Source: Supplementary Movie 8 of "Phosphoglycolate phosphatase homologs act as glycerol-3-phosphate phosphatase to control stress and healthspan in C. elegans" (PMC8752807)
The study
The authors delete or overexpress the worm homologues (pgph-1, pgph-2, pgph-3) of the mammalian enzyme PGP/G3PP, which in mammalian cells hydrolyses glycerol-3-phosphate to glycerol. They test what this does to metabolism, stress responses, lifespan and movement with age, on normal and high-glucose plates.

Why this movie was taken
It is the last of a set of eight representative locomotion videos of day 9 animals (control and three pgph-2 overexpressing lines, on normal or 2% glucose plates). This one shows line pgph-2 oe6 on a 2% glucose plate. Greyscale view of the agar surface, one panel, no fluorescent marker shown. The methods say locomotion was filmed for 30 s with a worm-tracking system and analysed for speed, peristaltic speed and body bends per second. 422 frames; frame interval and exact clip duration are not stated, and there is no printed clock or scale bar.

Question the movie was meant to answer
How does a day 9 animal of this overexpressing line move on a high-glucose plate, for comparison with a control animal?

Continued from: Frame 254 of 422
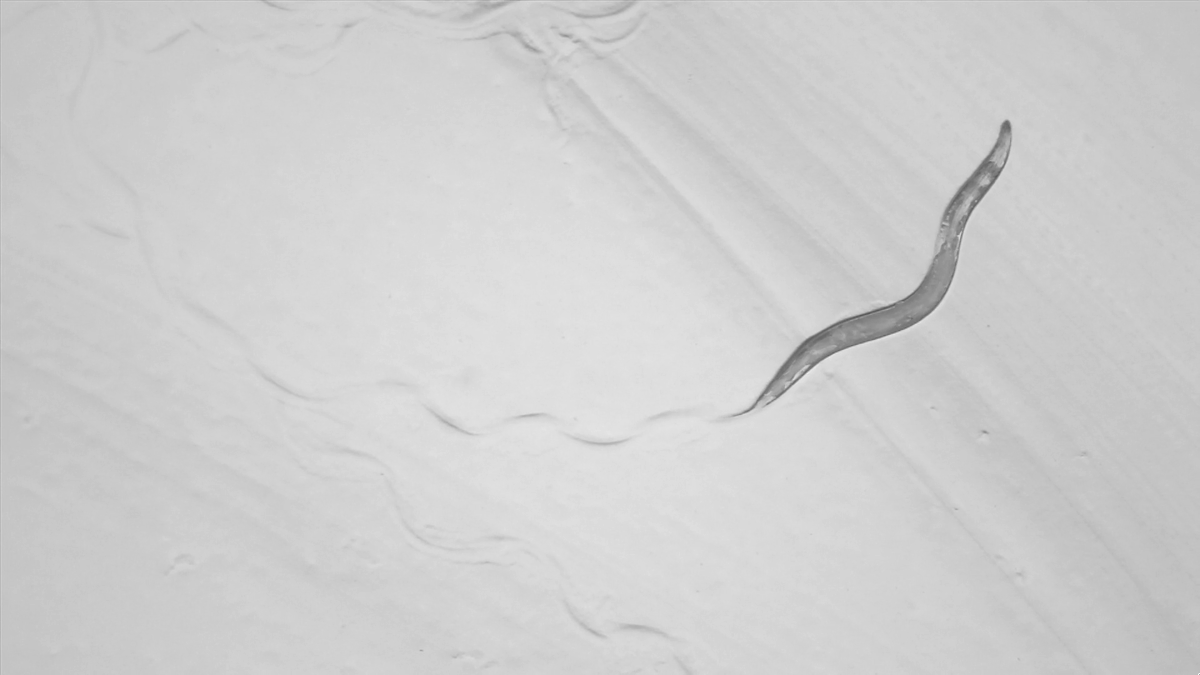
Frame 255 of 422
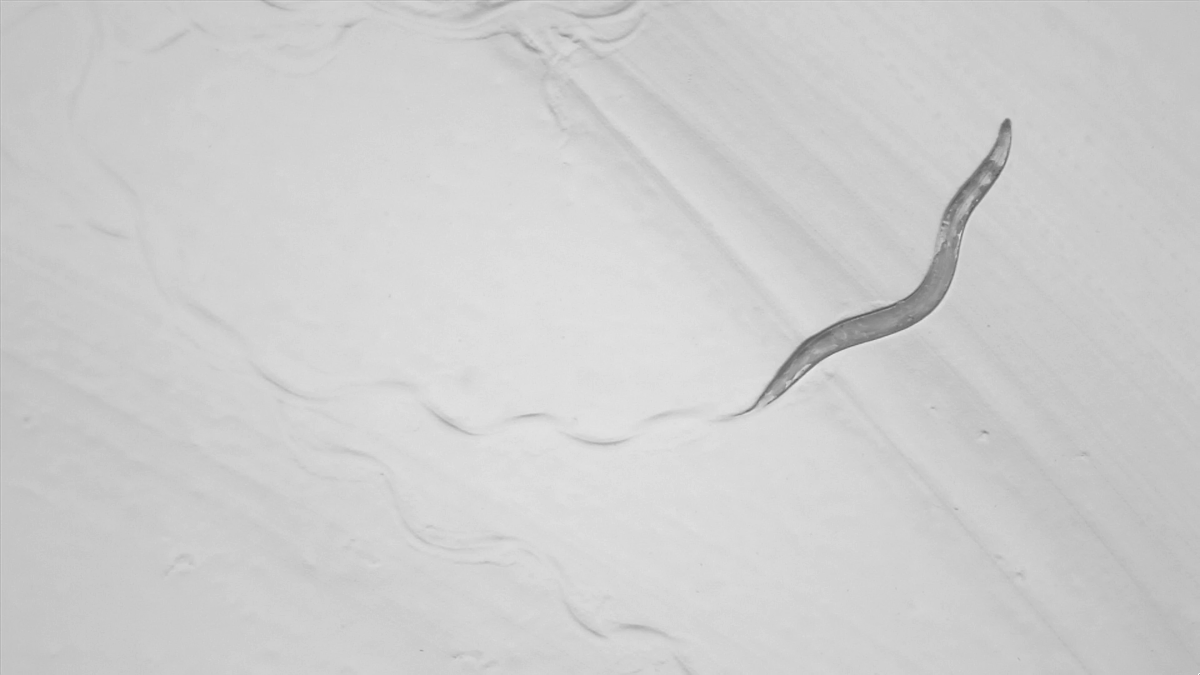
The worm does not visibly change its posture over this single frame. The new head bend, the fading neck bend behind it and the deeper trunk bend all keep their shape, and any creep of the nose is well under 1% of a body length, too small to separate from image-refresh effects.

That stillness is expected from the crawling rhythm and is not evidence of a pause. With head cycles of about 95–135 frames, one frame covers only about 1% of a cycle, and the worm's usual progress would carry it only about 0.3% of its length. The muscles are probably still holding the same pattern of contraction while the head circuit continues its switch. The slight nose curl is still present, so it was not a single-frame flicker, but whether it deepens and passes into the neck remains to be seen.

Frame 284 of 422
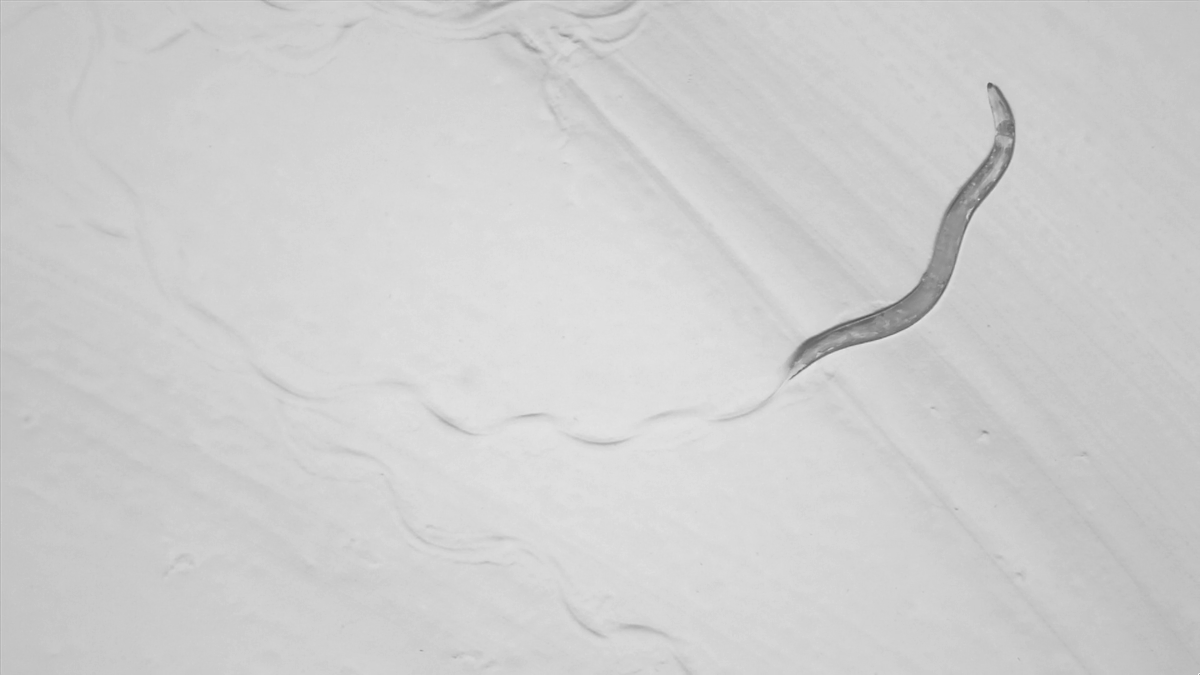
The worm turns the slight nose curl seen earlier into a true neck bend, so it was the start of the next undulation and not a brief foraging flick. The nose curls steadily to this side, without the hesitation seen before. The apex starts just behind the tip and ends near the probable terminal bulb. Head muscles on that side probably contract first, with neck muscle recruited as the bend is handed back.

The previous counter-bend stays almost fixed on the agar while the boundary between paler front tissue and darker trunk slides into it. Front-trunk muscle is therefore inheriting it on schedule. At the rear, the last bend nears the tail, and the body advances about a tenth of its length at both the tissue boundary and the tail, matching the faster earlier intervals.

Front and rear moving together suggests little slip or stretching. The late-forming curl therefore has not reduced drive, and this neck bend is so far shallower than the first deep swing.

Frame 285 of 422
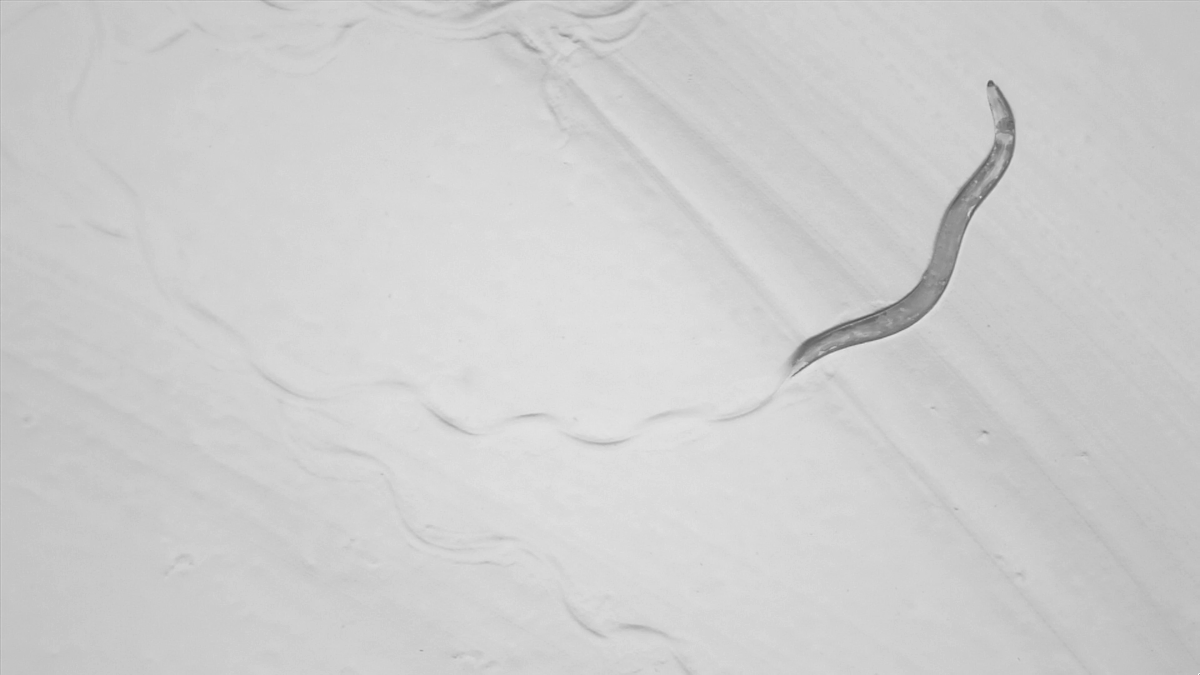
The worm keeps the same undulation and slides forward very slightly, with no visible change in its muscle pattern over this single frame. The nose, the probable terminal bulb, the boundary between paler and darker tissue, and the tail all shift along the body's path by roughly half a percent of body length, while the neck bend and trunk bends keep their shape and place on the agar. Because the landmarks move together, the body is probably sliding through its groove as a unit, not stretching or being dragged sideways.

The shift is close to the 0.3% or so expected per frame from its usual progress, and image refresh could account for the excess, so it is not evidence of a burst of speed. The neck bend has not begun to release at the nose; the head muscles are probably still contracted on this side.

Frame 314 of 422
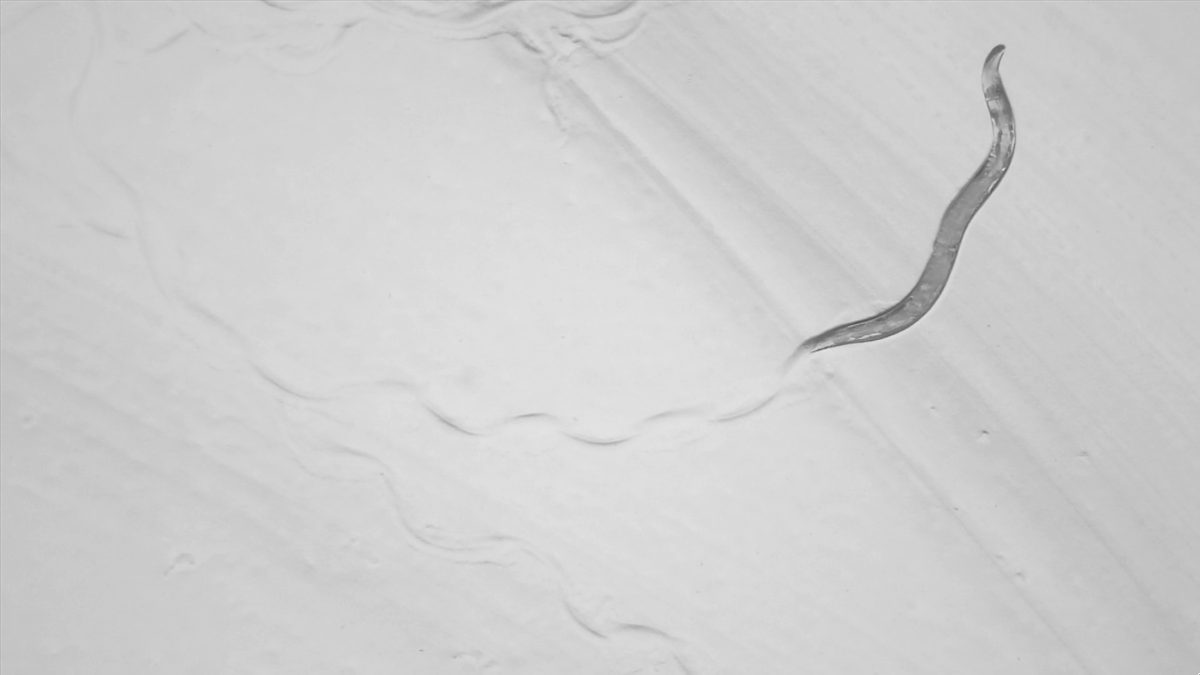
The worm releases its neck bend at the nose and starts the opposite one, so its head muscles keep alternating. The nose first slides on along its old heading, straightens by about frame 299, then crosses over by about frame 304 and curls further without swinging back. The neck bend stays almost fixed on the agar while the probable terminal bulb slides ahead of its apex, so muscle behind the pharynx now carries that curvature, probably through motor-neuron and stretch feedback.

A transverse mark at midbody, probably the vulva, advances about 8–9% of a body length, much like the tail. Thrust therefore continues with little slip while the trailing bend runs out and the rear flattens, as in earlier cycles.

The previous crossing to this side came about 120 frames ago, after the nose hesitation had ended. That hesitation alone therefore cannot explain the longer cycles, although forward progress has not dropped, so this need not mean fatigue.

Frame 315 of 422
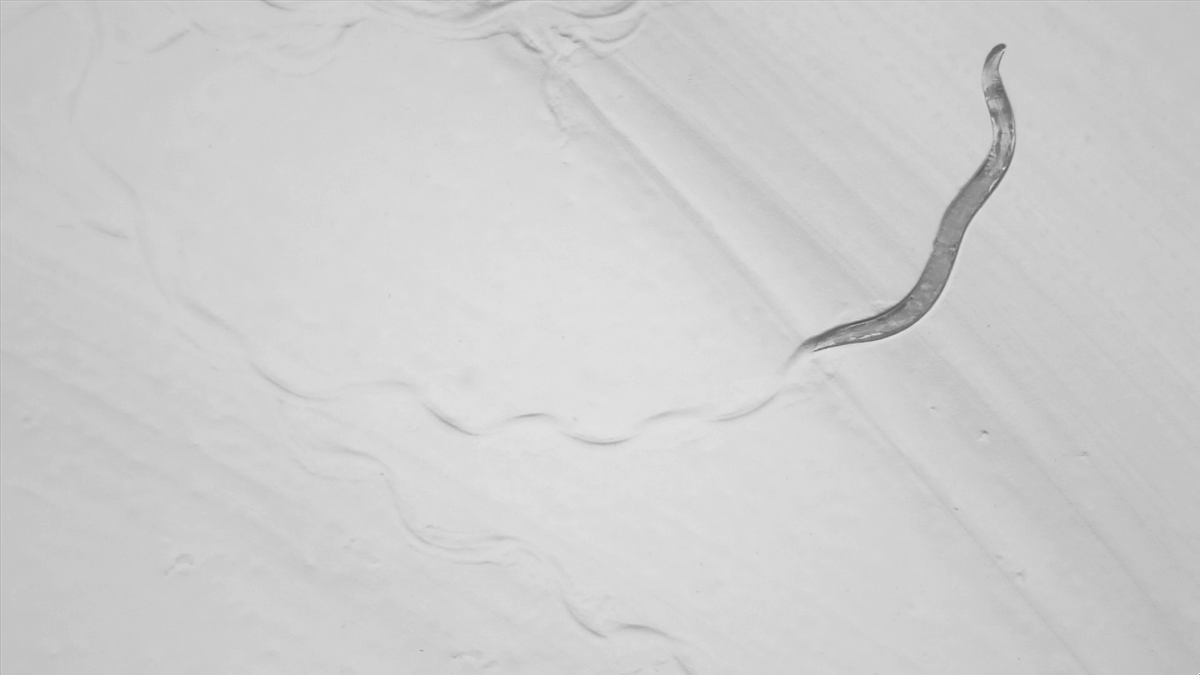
The worm keeps the same muscle pattern over this single frame: the nose stays curled to the new side, and the neck bend behind it and the rear trunk arch hold their shape and place on the agar. The nose curl has not visibly deepened or begun to release, so the head muscles are probably still contracted on this side.

The probable vulva and the probable back end of the pharynx creep forward by roughly 0.3% of a body length, about what the usual progress predicts for one frame. The tail tip seems to shift slightly more, but the difference is too small to separate from image refresh. The worm therefore appears to be sliding on through its groove without a pause, though one step this small cannot establish its speed. Whether the nose curl grows into a full neck bend remains to be seen.

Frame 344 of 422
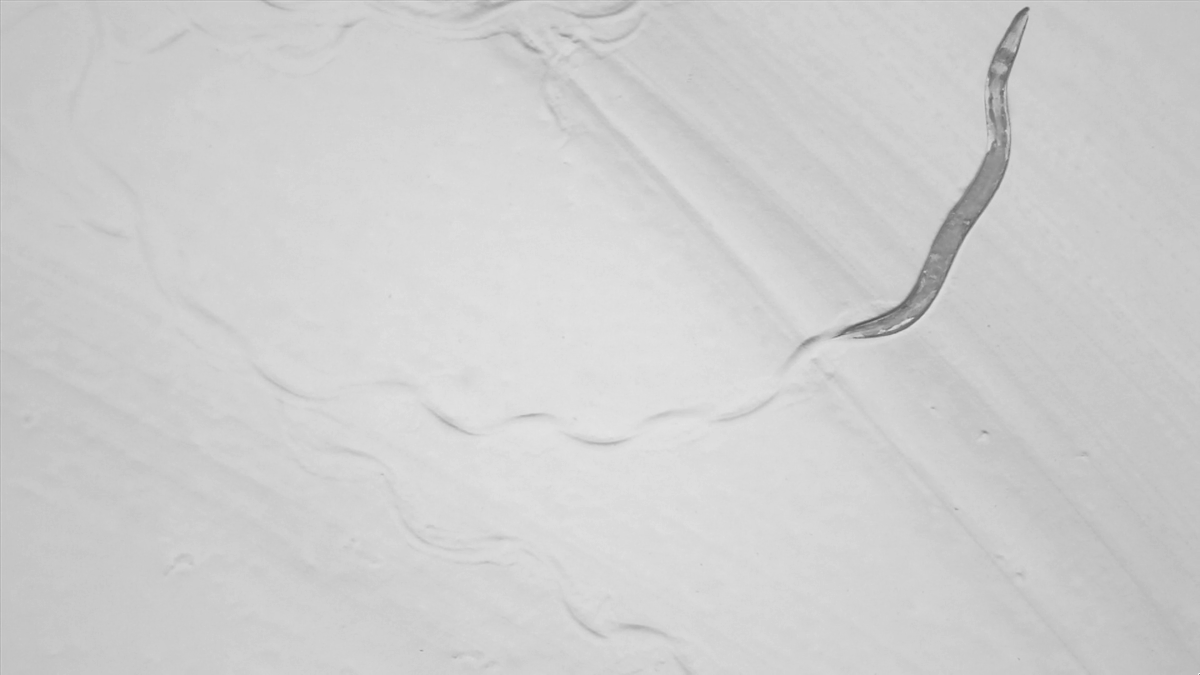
The worm turns its nose curl into a neck bend and then releases it, answering the question left at frame 315. The nose curls further until about frame 325–329, holds through about frame 334, then straightens by frame 344 without clearly crossing to the other side. The curve remains behind it near the probable terminal bulb. Head muscles on the shortened side are probably relaxing while neck muscle keeps contracting, which is the same hand-back seen in earlier cycles. From crossover to release took about 40 frames, close to the roughly 45 of the previous bend to this side.

The boundary between paler and darker tissue slides into the older bend, and the rear arch moves closer to the tail. The trunk advances 7–9% of a body length, at the low end of earlier intervals, while its bends drift back over the agar by about 2–4%. Forward movement therefore continues, but with some slip. The nose's larger gain partly reflects its uncurling, not faster crawling.

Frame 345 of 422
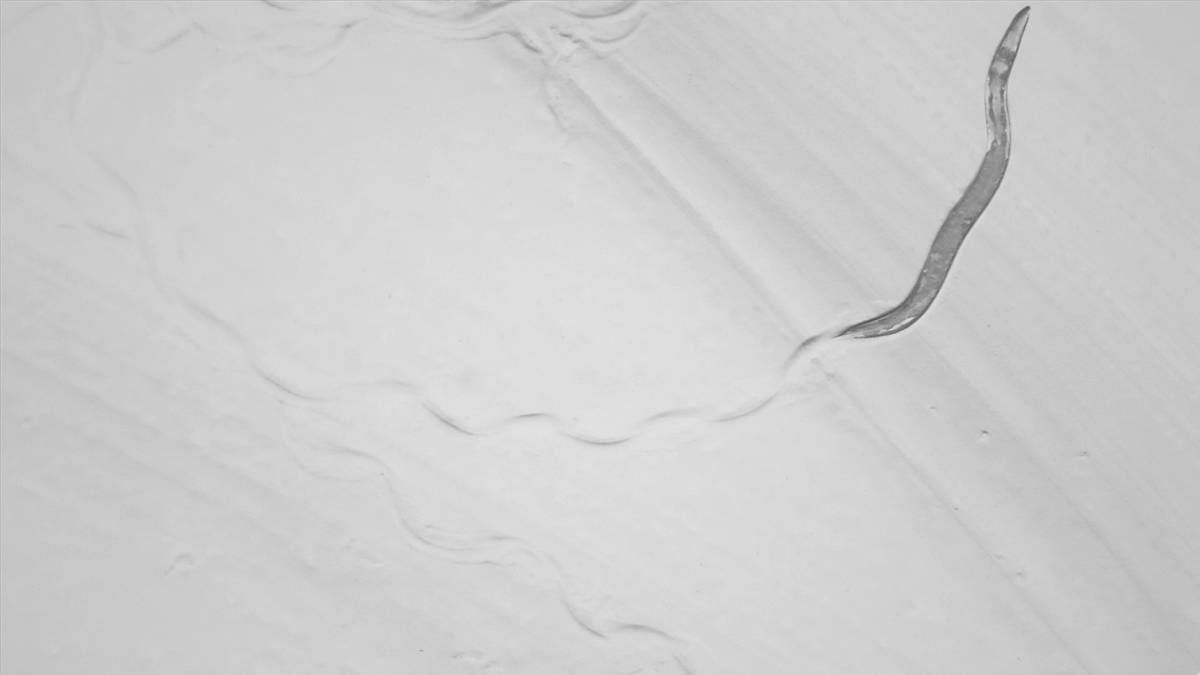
The worm holds the same contraction pattern over this single frame. The nose stays nearly straight, without visibly crossing to the other side, and the curve behind it remains near the probable terminal bulb. The head muscles are therefore probably still between bends, with the shortened side released but the opposing side not yet clearly contracted. The front-trunk bend and rear arch also keep their shape and place on the agar.

The boundary between paler and darker tissue may creep forward by about half a percent of body length, while the tail and probable vulva show no clear shift. At the recent pace of about 7% per 30 frames, only about 0.2% is expected, so the mismatch is more likely image refresh than stretching of the front or a stalled rear. This step shows neither a pause nor a change in drive, and the next nose swing is still to come.

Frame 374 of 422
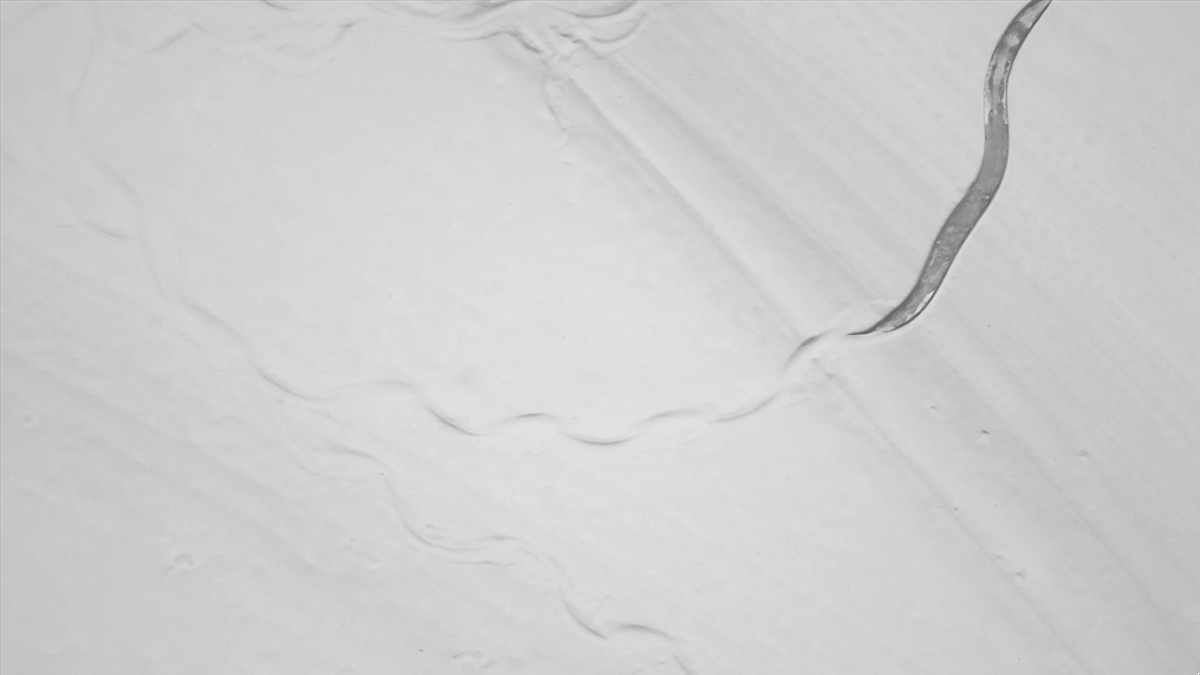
The worm begins the expected head switch but does not sustain it. Its nose tips slightly to the opposite side at about frames 346–356, then curls again toward the same side as the existing neck bend. The opposing head muscles probably contracted only weakly and briefly before the earlier side took over again. This resembles the hesitation near frame 175. The nose tip reaches the edge of the view from about frame 351, so its final posture is partly cut off.

Behind it, renewed bending of the head adds to the old neck bend, making one long, open curve from the pharynx into the front trunk. More dark trunk tissue slides into the front-trunk bend, and the last arch nears the tail. The trunk advances 7–8% of a body length at the front, at the probable vulva and at the rear, slightly less than the interval before and about the same as in frames 45–105. The thin tail tip seems to gain less, probably because it is hard to tell from the shaded groove edge. Trunk drive therefore continues through the incomplete head switch, as it did in the earlier hesitation.

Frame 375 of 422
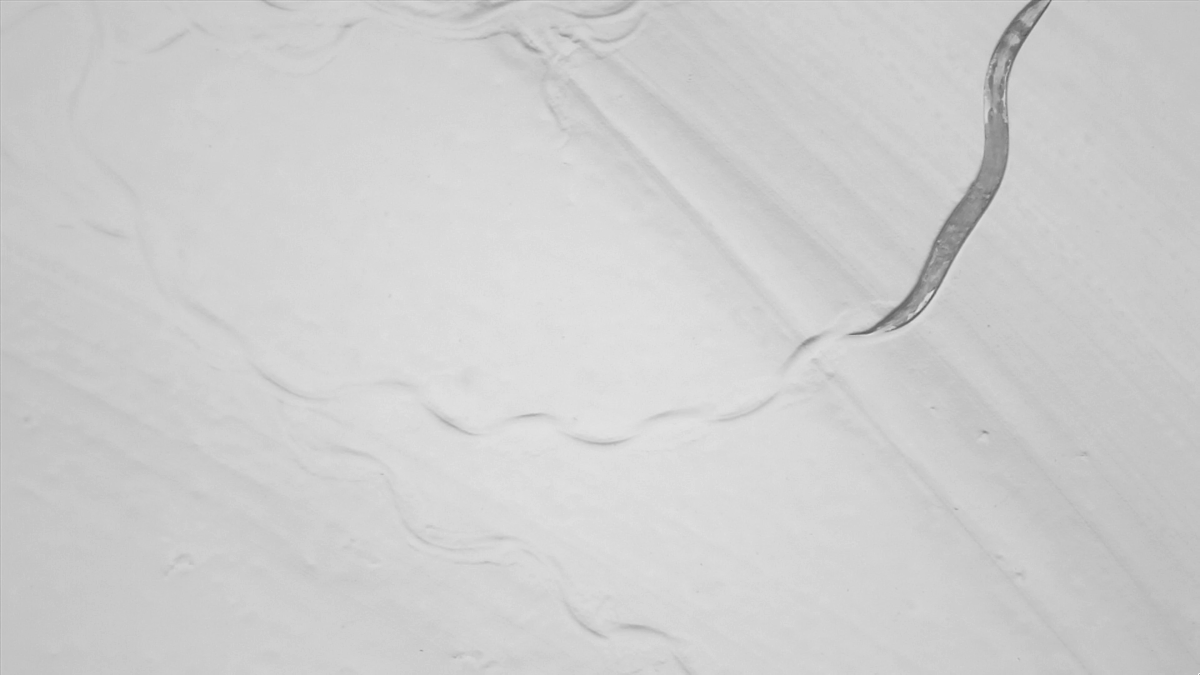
The worm shows no change in posture over this single frame. The bend behind the head, the front-trunk bend and the last arch near the tail keep their shape and their place on the agar, so the same body-wall muscles are probably still contracted. The probable vulva creeps forward by roughly 0.2–0.3% of a body length, while the tail tip shows no clear advance.

That creep is what the recent pace of 7–8% of a body length per 30 frames predicts for one frame, so the worm is probably still sliding forward without a pause, although a step this small is hard to separate from image-refresh effects. The tail also shows no backward slide into its groove, so there is no sign of a reversal. With the nose tip at the edge of the view, the vulva and tissue boundary are now the better guides to forward thrust.

